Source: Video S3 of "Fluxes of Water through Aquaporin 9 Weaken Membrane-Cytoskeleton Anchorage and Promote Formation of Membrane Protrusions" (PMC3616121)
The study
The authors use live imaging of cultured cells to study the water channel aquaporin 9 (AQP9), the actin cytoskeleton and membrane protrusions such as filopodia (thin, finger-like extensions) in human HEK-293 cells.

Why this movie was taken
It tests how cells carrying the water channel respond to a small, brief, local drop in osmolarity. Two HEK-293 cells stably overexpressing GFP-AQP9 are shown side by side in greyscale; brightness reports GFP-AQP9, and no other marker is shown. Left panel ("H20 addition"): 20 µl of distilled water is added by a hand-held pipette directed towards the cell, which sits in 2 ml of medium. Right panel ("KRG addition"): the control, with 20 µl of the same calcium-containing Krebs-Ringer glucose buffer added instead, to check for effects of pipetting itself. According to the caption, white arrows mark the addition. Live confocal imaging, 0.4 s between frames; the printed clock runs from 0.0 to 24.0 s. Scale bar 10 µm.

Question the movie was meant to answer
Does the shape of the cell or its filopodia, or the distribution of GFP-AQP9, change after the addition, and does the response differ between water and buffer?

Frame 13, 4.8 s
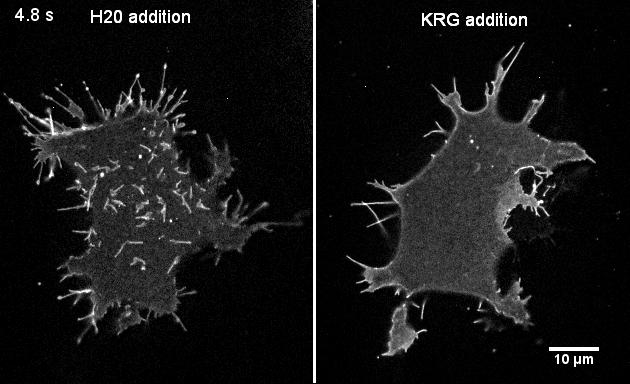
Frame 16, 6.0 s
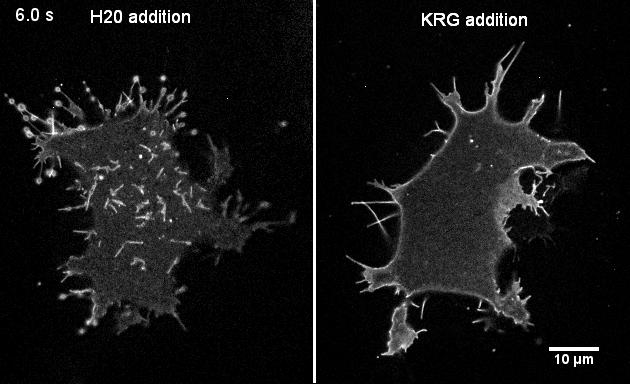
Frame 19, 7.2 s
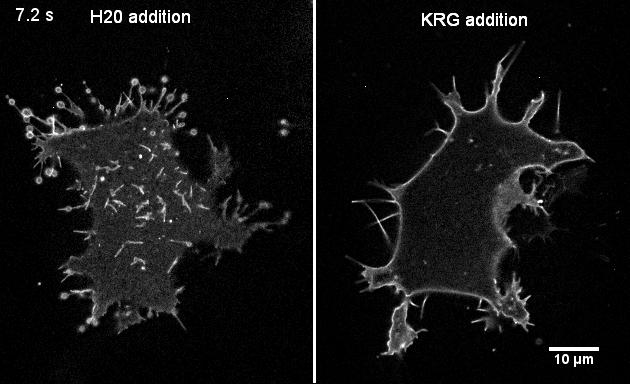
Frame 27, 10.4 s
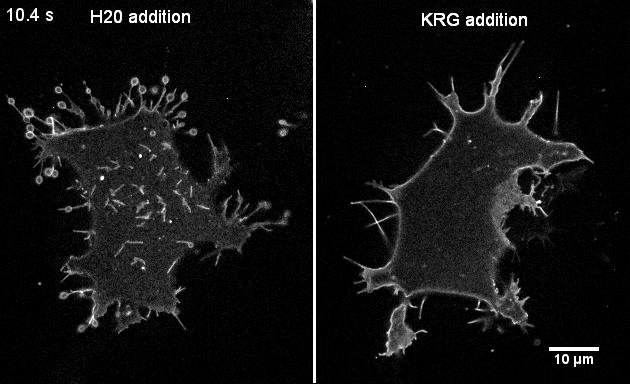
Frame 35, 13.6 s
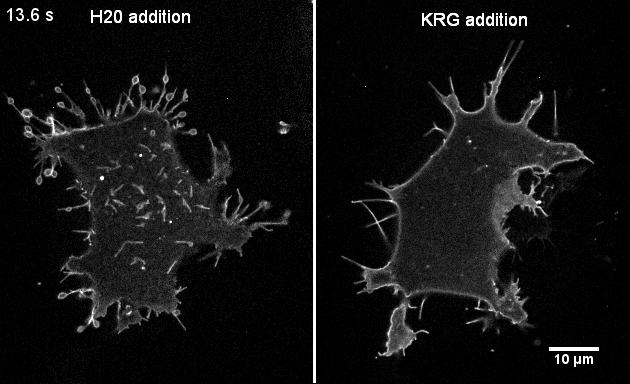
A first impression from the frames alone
Filopodial swellings form along the shaft as beads, slide toward the cell and meet, and turn lemon-shaped around a filopodium that regains its length. The frames show knobs at tips and partway along shafts by 4.8 s, and some filopodia carry a row of beads with thin links at 6.0-7.2 s. One bulb slides about 2 µm cellward, and another slides about 1.5 µm to meet a smaller one. By 16.8 s many are lemon-shaped, some with a thin point beyond, and one tall filopodium regains its full reach. Pearling of membrane tubes under tension and its coarsening are established. That osmotically driven membrane pearls form and move around a surviving actin bundle is inference. It would mean that membrane-actin attachment, and not only water entry, decides where fluid collects.

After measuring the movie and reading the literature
Water-shocked cell fingers bead up, then smooth out
Within half a second of a puff of water, thin fingers of one cell turned into bulbs, sometimes several on one finger; 2 of 8 followed bulbs slid more than 2 µm toward the cell, one pair met and may have fused, and the bulbs then stretched into lemons and faded.

What cannot be settled here comes first: this movie has no actin marker, membrane dye or z-stack, so neither fusion of bulbs nor a surviving actin core can be proved, and nothing tests whether membrane-actin links choose bulb positions.

What is seen is clear. A filopodium is a membrane tube around an actin bundle. In one water-treated cell the filopodia stopped being smooth within one 0.4 s frame. Blobs outside the cell rose from 0-1 to 17 by 6.0 s and fell to 3 by 24 s; the one buffer-treated cell stayed at 1-4 and smooth. Several bulbs can sit on one shaft, joined by dim links, though in the most striking row the bead nearest the cell belongs to a shorter neighbour. Rows of bulbs recur in the other water movie, S4.

Some bulbs move. Of eight followed, two slid more than 2 µm cellward, one mostly within 0.8 s, while the next bead outward from the other held still; a third moved about 1.3 µm, perhaps by bending, and five hardly moved. One slider met a smaller bead and a single ring remained. The areas add up, but ordinary swelling of the larger bulb would give the same size, and at least three other touching pairs stayed separate. Meeting is confirmed; fusion is a single candidate.

Five of five measurable bulbs turned from near-round to lemon-shaped. The one filopodium measured for length apparently shortened, then returned to its old tip row, while a faint remnant stayed near the old tip behind a dark gap. Draining and refilling fits better than retraction and regrowth there. A long filopodium in S4 stayed short some 16 s after its pulse, so recovery is not general.

The best account is pearling of a membrane tube under sudden osmotic load, known from membrane tubes and axons. Separate blebs over water-channel clusters, the authors' view, remain possible, particularly for the bulbs that stay put; their inhibitor data show a need for AQP9.

The paper shows this very cell in Fig 3A and plots the in-line beads in Fig 3B; Fig 6 follows bulb growth and decline. I did not find sliding, meeting or refilling in the text I read. The nearest outside paper I opened saw axonal pearls neither move nor coalesce, and nanotube theory predicts a barrier to fusion. The key older papers could not be read, so what is new is modest: two sliding bulbs and one tip remnant in one cell.

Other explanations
1. Local blebs over AQP9-rich spots (the authors' view). For: AQP9 inhibitor and Hg2+ data, Fig 3B profile, and the 5 of 8 bulbs that stay put. Against: 2 of 8 slide; bead sites at 4.8 s fell at scattered percentiles of earlier brightness (0.08-0.99) in two shaft profiles, a weak test because filopodia moved and overlap. About 25% as the whole story; also compatible with pearling as the nucleation step.
2. Focus change, bending or overlap. True for one row's last bead. Could explain the apparent fusion (about 40%) and part of the length change (about 30%). Under 3% for the beading itself, given rings absent before and in the buffer cell and present in S4.
3. True retraction with actin loss, then regrowth. Against for the tall filopodium: tip remnant and return to the same row. For: the S4 filopodium that stayed short. About 20%.
4. Pipetting force. Against: the buffer cell shows focus/brightness changes but no beads. Under 3%; one control cell.

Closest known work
Nearest opened: PMC3616121 (source): same cell and the same bead row plotted; sliding, meeting and refilling not described.
PMC11706780 (opened): axons pearl and osmolarity changes pearl size through membrane mechanics; it cites osmotic pearling of larger axons (Pullarkat 2006) and reversible pearling in live cells after actin cortex loss (Heinrich 2014). Differs: axons, and it saw no movement or coalescence of nanopearls.
PMC7018976 (opened): nanotube bead theory with an energy barrier to two beads fusing.
PMC2682576 (opened, a check, no match for beads). PMC11257967 (opened, a check: beads-on-a-string in I-BAR simulation). PMC4490561 (abstract only, a check: apoptotic beaded protrusions). PMC4026785 Heinrich 2014 could not be opened, nor were the original osmotic axon papers read, so they may already contain moving or merging pearls.
Left as new: movement of 2 of 8 water-induced bulbs along filopodia, and one tip remnant.

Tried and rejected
Whole-frame drift as the cause of sliding (at most 0.6 px). Bulb halo as the cause of the tip remnant (dark gap at y=70). Area matching as proof of fusion: rejected, because ordinary swelling of the larger bulb gives the same area. A general claim that bulbs slide (5 of 8 hardly move). The four-bead row as one filopodium. The highest-AQP9 rule from two profiles: inconclusive. Discarded tracks that jumped to neighbours (A1 and B2; 'tip1' and 'mid143') and the fixed-centre diameters of a check.

